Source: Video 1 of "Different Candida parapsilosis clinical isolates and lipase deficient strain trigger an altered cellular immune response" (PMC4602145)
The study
The authors film macrophages meeting the yeast Candida parapsilosis, comparing clinical isolates, and comparing isolate GA1 with a mutant made from it that lacks the secreted lipase genes LIP1 and LIP2. They measure macrophage migration, engulfment time, uptake and host cell damage.

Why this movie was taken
It shows the co-infection experiment, in which J774 mouse macrophages receive GA1 and lipase-mutant yeasts together (1.5 GA1 : 1.5 mutant : 1 macrophage). Grey is bright field. Red is Lysotracker Red, marking acidic compartments of the macrophages. The yeasts were stained before mixing, one strain with FITC (green) and the other with calcofluor white (apparently shown cyan). Which strain is which colour is unsure: the methods say GA1 is FITC and the mutant calcofluor white, but a figure legend says the reverse, and both labellings were used. Spinning disc confocal, 40X oil objective. Single panel. The printed clock runs from 0 to about 1 h 4 min over 33 frames, about 2 min apart. Scale arrows 10 µm.

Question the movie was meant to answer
When both strains are present, do macrophages take up yeasts, of which colour, how many and when?

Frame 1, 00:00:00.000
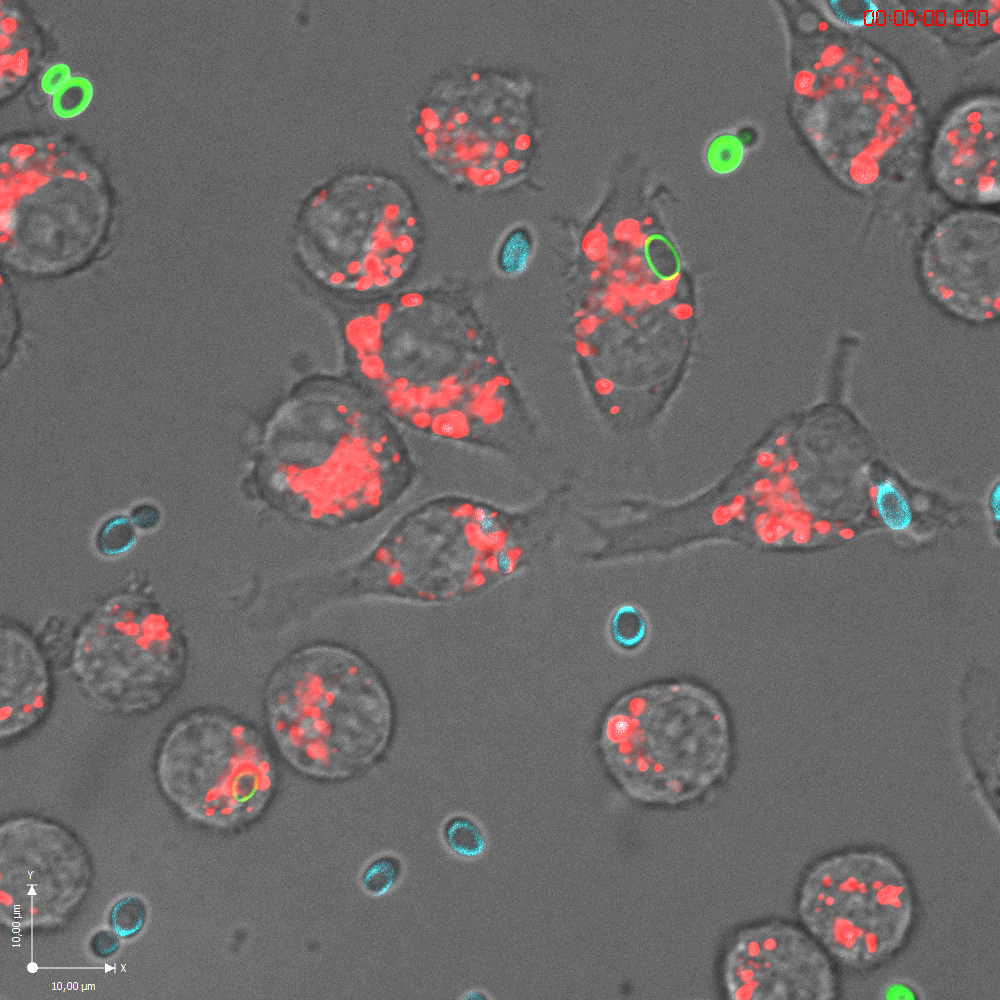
J774 macrophages share the dish with two strains of *Candida parapsilosis*, GA1 and its lipase-deficient mutant. Macrophages usually find yeast by extending processes and crawling, bind wall mannans and glucans through surface receptors, close an actin-driven cup around the particle, then acidify the phagosome by fusing it with endosomes and lysosomes. The co-infection asks whether one strain is taken up sooner or more often when both are available. Since the dye assignment is uncertain, I will call the yeasts FITC-stained and calcofluor-stained.

Uptake has apparently already begun, so clock zero is not first contact. One spindle-shaped macrophage holds a FITC-stained yeast whose wall abuts Lysotracker-positive vesicles, and a rounded macrophage holds another among its acidic compartments; phagosome fusion is possible, but overlap alone cannot prove it. A slender macrophage appears to contain two faint calcofluor-stained bodies, while a branched neighbour has a calcofluor-stained yeast at its edge, either bound or being engulfed. Most visible yeasts remain free, more of them calcofluor-stained. Several carry buds, some weakly stained, which suggests wall made after labelling and therefore living, growing yeast. Many macrophages are still round and empty in this plane, with acidic vesicles gathered beside the nucleus; others are elongated, probably migrating or probing.

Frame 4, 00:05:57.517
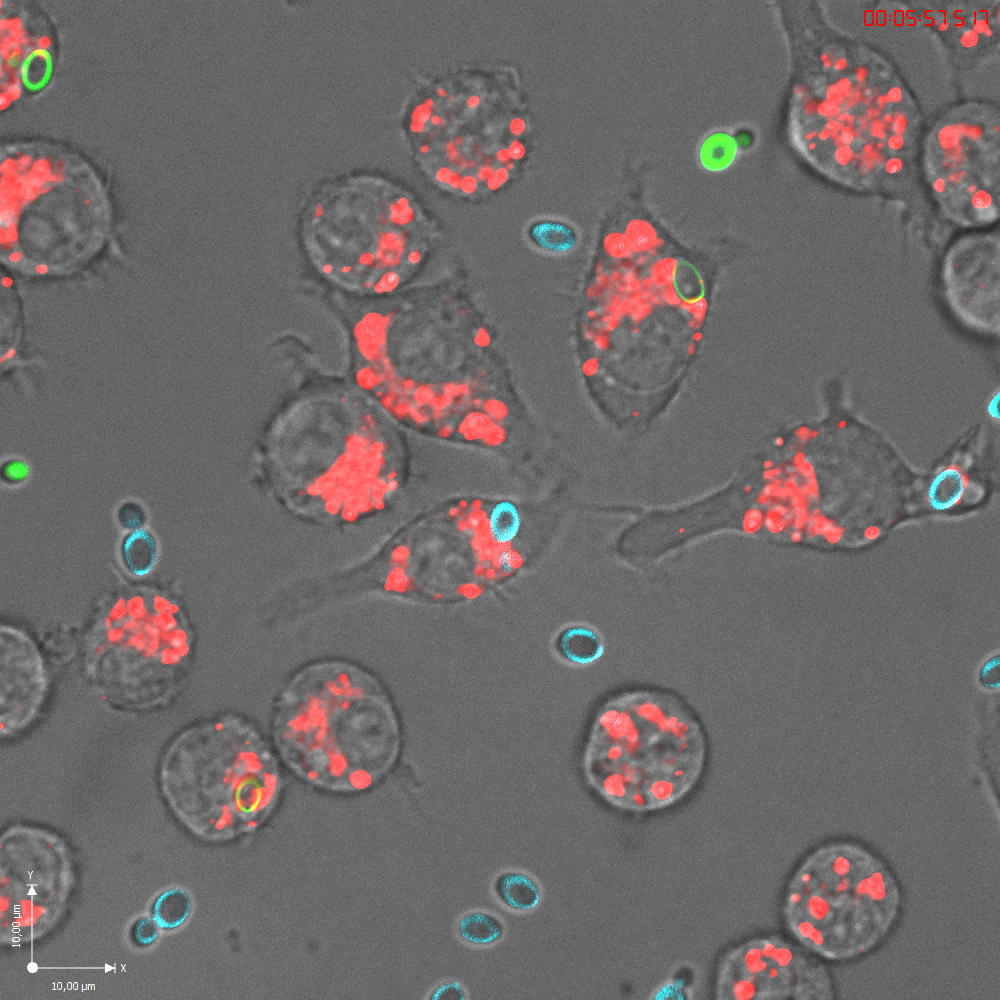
Macrophages engulf yeast of both stains within minutes. The field-edge macrophage touches the FITC-stained mother-bud pair at 0 min and by 2 min has closed its margin around both cells, bud first against acidic vesicles. This is near or below the 6.2 min mean from first contact to full internalisation measured for live *C. parapsilosis* in J774.1 cells (PMC4238376), so binding had probably begun before the movie. Actin-driven cup closure is the likely mechanism. By 6 min the mother's wall is overlapped by Lysotracker and the pair's FITC signal is about half that at 4 min; early acidification could dim FITC, but the bud has also left the plane.

The branched macrophage wraps ruffles and fine processes round the outer end of its calcofluor-stained yeast at 0-2 min, and by 4 min the whole yeast lies inside its margin with Lysotracker against one pole. The yeast then moves about 5 µm outward into a swelling of the process, so an enclosed yeast can still be carried away from the nucleus as the cell edge remodels.

The slender macrophage's two calcofluor-stained bodies wax and wane, more likely by moving through focus than by new uptake. The spindle-shaped macrophage keeps its FITC-stained yeast against acidic vesicles; its fluctuating signal is not evidence of digestion. Most other free yeasts merely drift.

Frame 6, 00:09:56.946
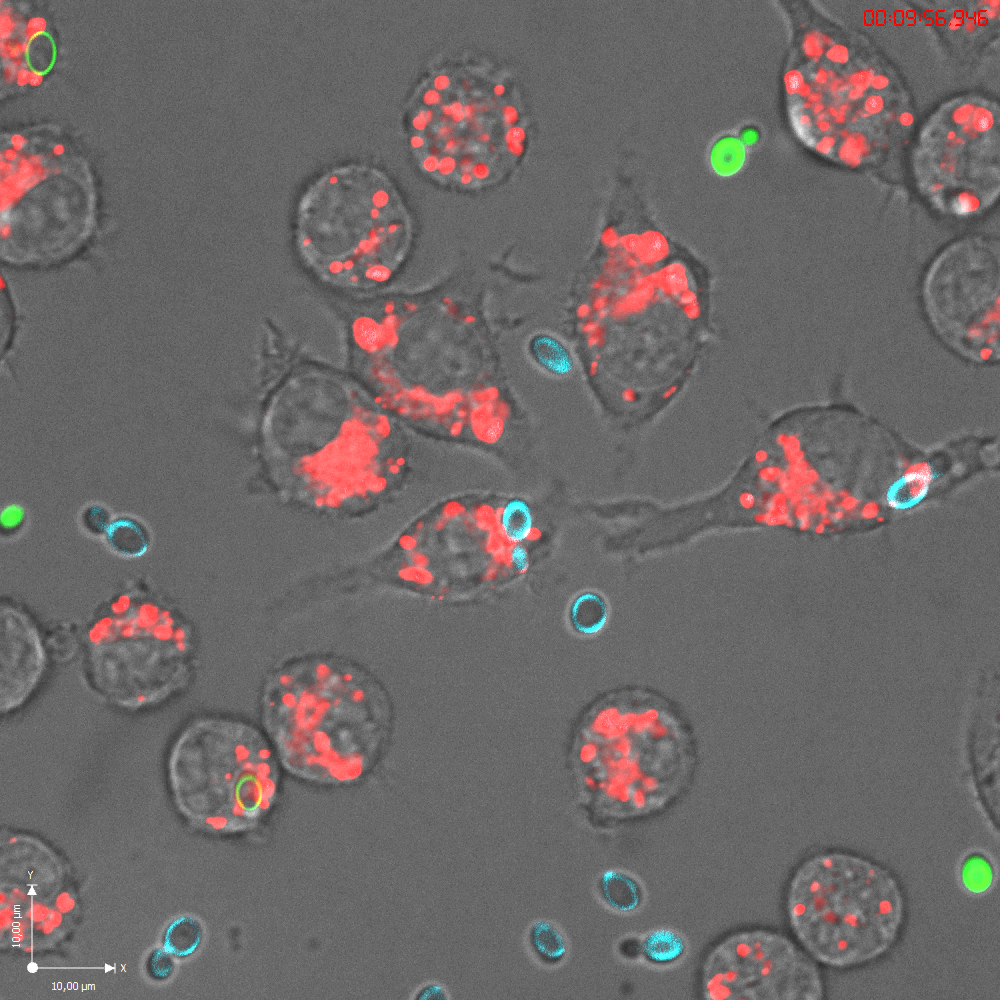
The branched macrophage pulls its calcofluor-stained yeast back from the process to the edge of the cell body. Over four minutes the yeast retraces about 5 µm, undoing its outward trip of the previous minutes, while Lysotracker-positive material travels beside it. Phagosomes elsewhere are carried by dynein on microtubules, but this out-and-back movement fits extension and retraction of the process at least as well. The cell's opposite arm splits into thin, irregular tips, so its cortex is still remodelling.

The field-edge macrophage may be acidifying its new phagosome. The pair's FITC signal falls to about a quarter of its 4-min value, with the mother's wall now a thin, sharp ring edged by acidic vesicles, while the free FITC-stained pair stays bright. FITC responds to pH around a pKa of 6.4 (PMC3220666), so an acidic phagosome would dim it; the bud leaving the plane accounts for part of the loss.

The spindle-shaped macrophage's FITC-stained yeast fades, then disappears among acidic vesicles, probably by leaving the plane, since nothing shows expulsion and digestion this fast is unlikely. The slender macrophage briefly spreads a thin front sheet, then withdraws it, keeping both calcofluor-stained bodies.

No new capture is clear. A drifting calcofluor-stained yeast comes to lie beside the spindle-shaped macrophage, without a visible cup. The free FITC-stained pair's bud now nearly matches its mother, so its earlier dimness was probably focus, not new wall.

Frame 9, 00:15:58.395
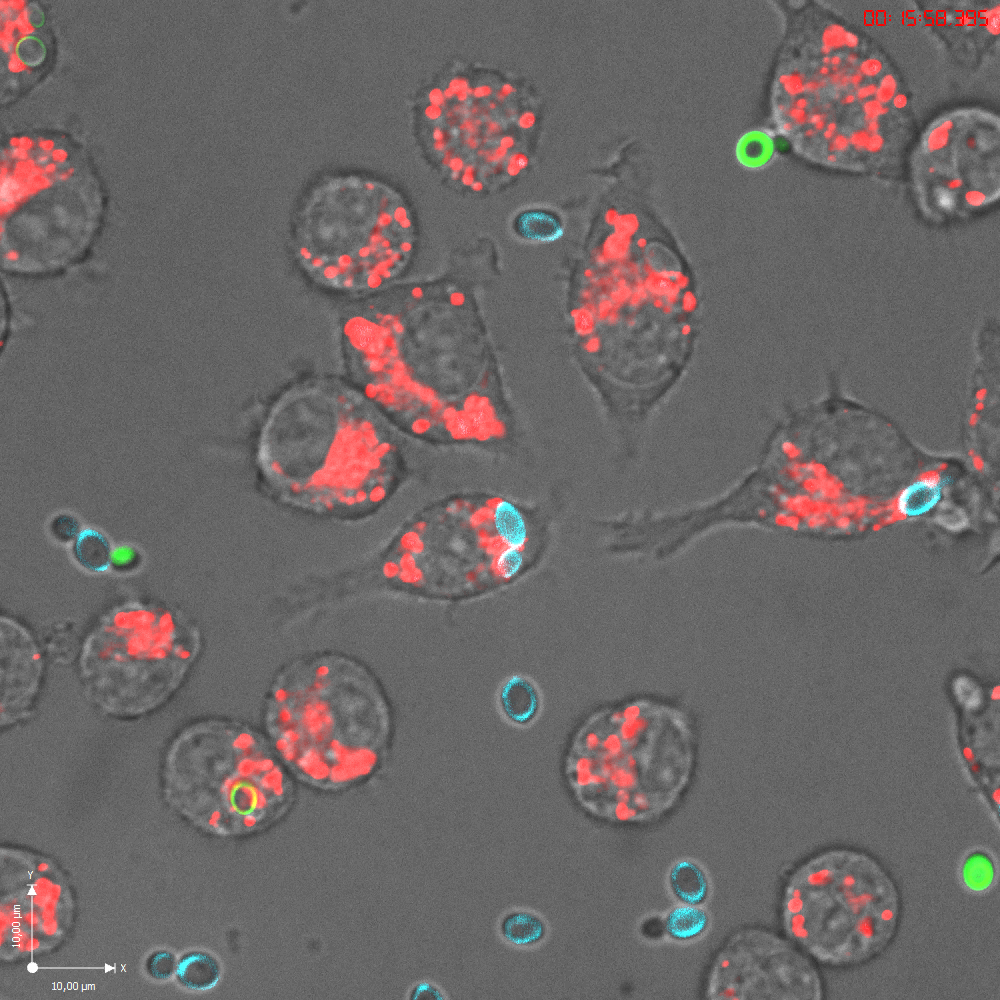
Three macrophages now contact new yeasts, and one is clearly ruffling over its catch. A yeast lying just above the fluorescence plane sits at the margin of the branched macrophage's front process at 14 min; two minutes later the cell has drawn it against the process and folded membrane around it, close to the calcofluor-stained yeast already inside. Its wall is out of the plane, so its stain cannot be read yet. At the opposite edge, a macrophage meets a calcofluor-stained yeast at about 12 min; the yeast tilts out of the plane but a yeast-sized body stays pressed against the margin at 14-16 min, probably the start of a second engulfment.

The free FITC-stained mother-bud pair becomes bound. It stays put for about four minutes while a macrophage's margin reaches toward it, then moves roughly 3 µm to the cell, bud first, with the mother still outside; adhesion and actin-driven pulling probably brought it in.

The field-edge macrophage's two FITC-stained cells rotate inside the cell, now as separate thin rings against acidic vesicles. The spindle-shaped macrophage briefly pokes a pointed process toward the calcofluor-stained yeast beside it, then withdraws it. A clear, yeast-shaped body among its acidic vesicles is probably the yeast whose FITC signal vanished, seen out of the fluorescence plane. The slender macrophage's two calcofluor-stained bodies abut, so they are probably one budding pair.

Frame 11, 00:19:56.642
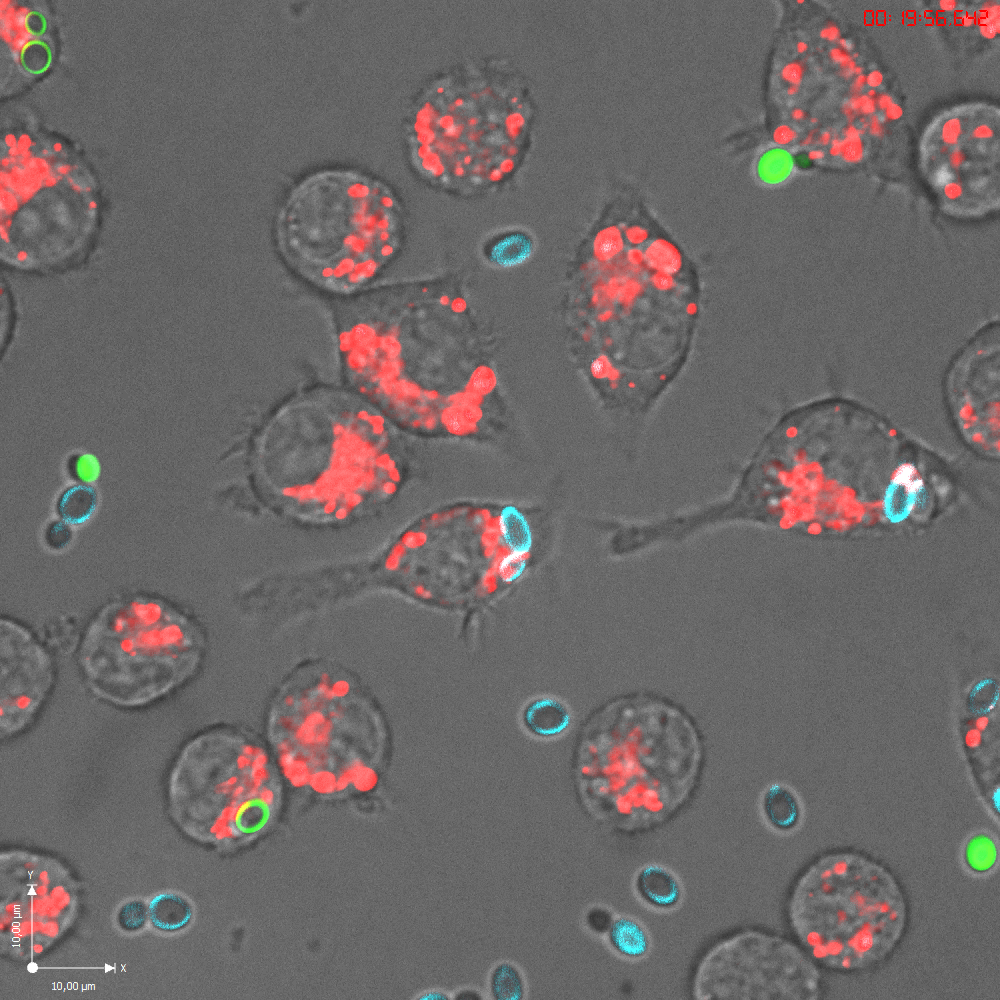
The branched macrophage takes up a second yeast. At 18 min fine arms of its margin reach around both sides of the body caught at 16 min, a phagocytic cup seen in profile; at 20 min the arms have gone and the yeast lies inside the cell against the first one. A faint calcofluor edge appears on it, so it is probably calcofluor-stained and still partly above the plane. Contact to enclosure took about four to six minutes, close to the 6.2 min mean reported for this species in J774.1 cells (PMC4238376). The first yeast turns as the process shortens, and Lysotracker and calcofluor overlap at one pole, consistent with phagosome maturation but not proof of it.

The macrophage at the opposite edge has apparently engulfed its calcofluor-stained yeast as well: the body at its margin at 16 min lies within the cell outline by 18-20 min, with acidic vesicles coming alongside.

The tethered FITC-stained pair is not enclosed. It swings so that its bud points away at 18 min, then lies with the dim bud over the margin at 20 min, with fine protrusions beside the mother. In the spindle-shaped macrophage a large Lysotracker-bright body comes to cover the clear, yeast-shaped body; acidic vesicles shifting over the phagosome explain this without filling it.

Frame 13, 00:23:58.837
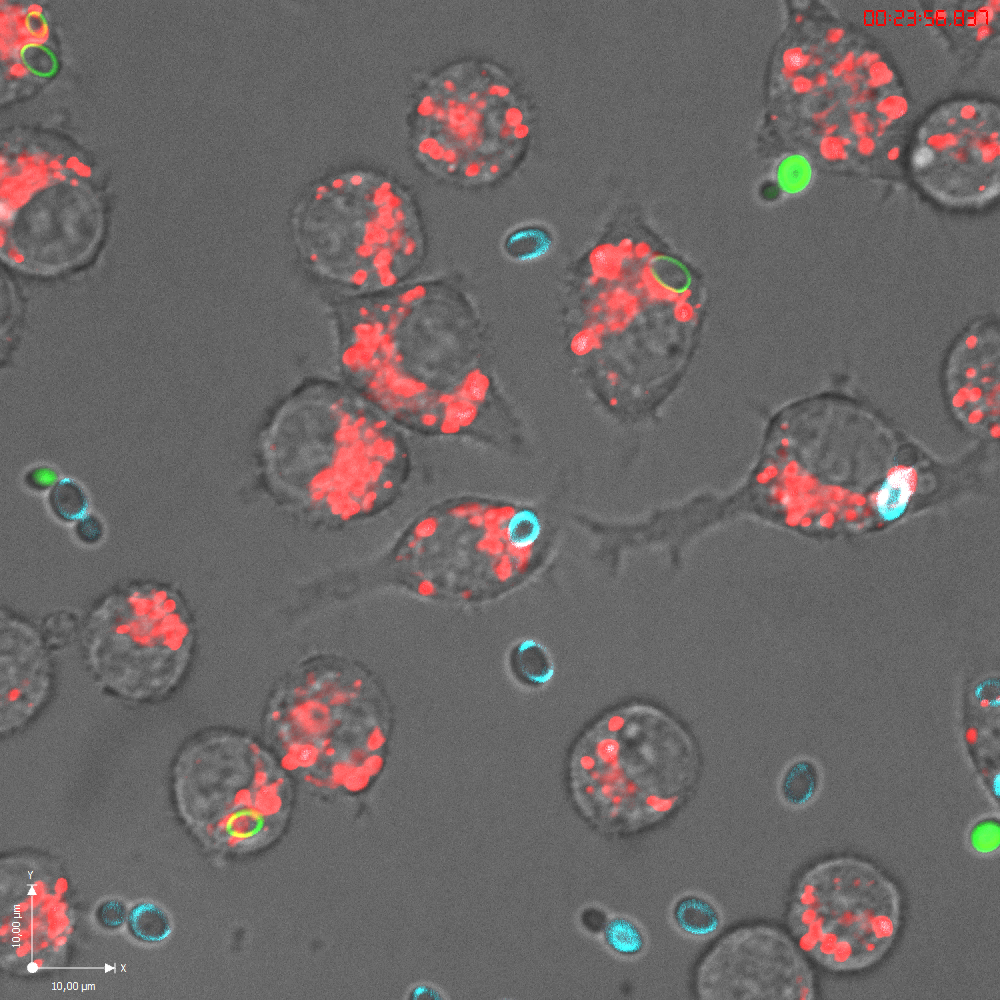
The spindle-shaped macrophage still holds its FITC-stained yeast: the ring reappears where the Lysotracker-bright body lay, with acidic vesicles pressed against one side and a darker yeast body inside. The earlier loss was therefore focus, and the vesicles lay over the phagosome.

The branched macrophage brings more acidic material onto its first calcofluor-stained yeast. Lysotracker overlaps roughly two-thirds of the calcofluor signal, up from under half at 20 min, consistent with lysosomes docking or fusing, although some may lie above or below. The second yeast has left the plane, so its phagosome cannot be followed here.

Capture at the other macrophage's margin stays reversible. The FITC-stained pair swings round so that the mother touches the membrane and the bud points outward. A ruffled sheet spreads beside it at about 22 minutes, then withdraws without enclosing it. Receptors probably tether the mother while actin protrusions keep trying.

Lysotracker also overlaps the FITC-stained yeasts in the rounded and field-edge macrophages, though turning yeasts could contribute. The branched macrophage's trailing process thins and sprouts side spikes. No new uptake is clear.

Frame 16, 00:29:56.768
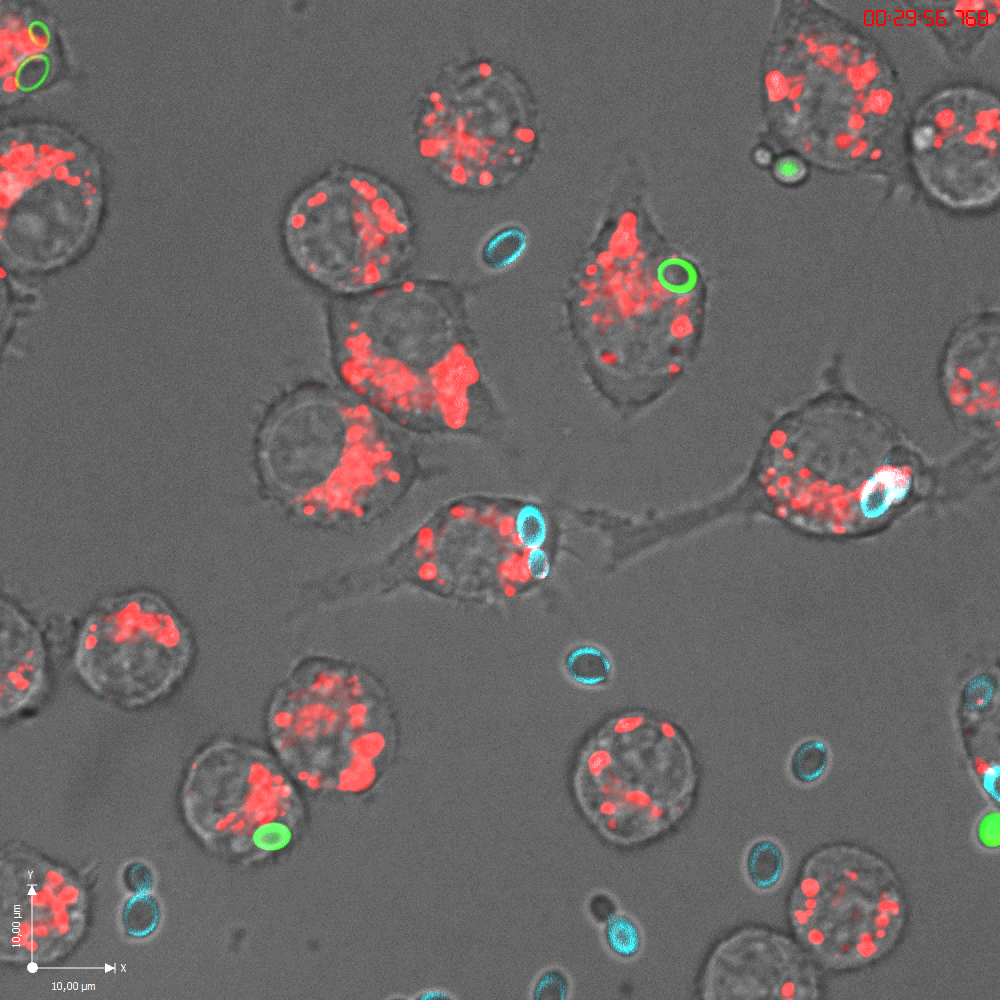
Engulfment stalls while yeasts already inside keep moving relative to the acidic compartments. The FITC-stained pair stays at its macrophage's margin: a second sheet spreads beside it at about 28 minutes, then withdraws by 30 without enclosing it. The pair turns refractile and leaves focus, so it has probably tilted or been lifted on its tether.

In the rounded macrophage, the FITC-stained yeast briefly disappears and returns nearer the margin without Lysotracker overlap, and the spindle-shaped macrophage's yeast keeps only fleeting contact with acidic vesicles. This weakens my earlier maturation reading for the rounded cell: that overlap may have been vesicles lying above or below. The branched macrophage's calcofluor-stained yeast, by contrast, keeps its Lysotracker-overlapping end while turning, making it the best candidate for lysosomal fusion.

The slender macrophage now clearly holds a calcofluor-stained mother and bud. The bud probably came into focus, since stained wall predates the movie. No new uptake is clear.

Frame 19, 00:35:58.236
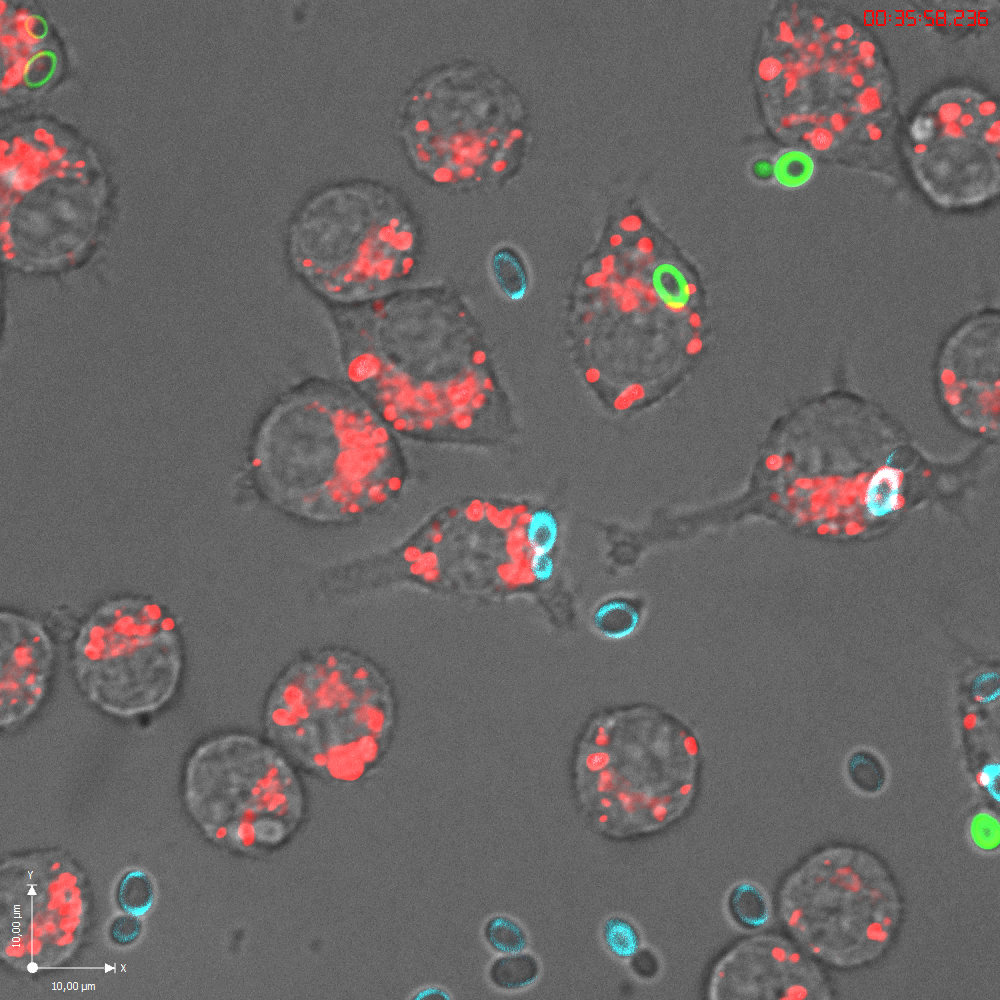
The slender macrophage probes for another yeast while keeping its mother-bud pair. A calcofluor-stained yeast moves about 6 µm in two minutes, probably by drift, to the tip of a thin process growing from the cell's front. They stay close or touching for about two minutes; then the process shortens into a blunt lobe, leaving the yeast behind. Binding was probably too weak to resist retraction or trigger a cup.

The yeast it fails to hold is alive and starts to bud: a tiny unstained bump appears on its previously smooth wall at 32-36 min. New wall made after staining carries no calcofluor, so this is growth during the movie.

The FITC-stained pair at the other macrophage's margin returns to focus, still outside, so its tether has held without engulfment.

The rounded macrophage's FITC signal vanishes, yet a clear, yeast-sized body remains beside acidic vesicles, most likely the yeast outside the fluorescence plane. In the branched macrophage, Lysotracker still overlaps around 60% of the calcofluor signal, slightly less than at 30 min, so close contact with acidic compartments has lasted over ten minutes. At the opposite edge, a macrophage holding two calcofluor-stained bodies keeps a FITC-stained yeast at its margin, without visible inward progress. No new uptake is clear.

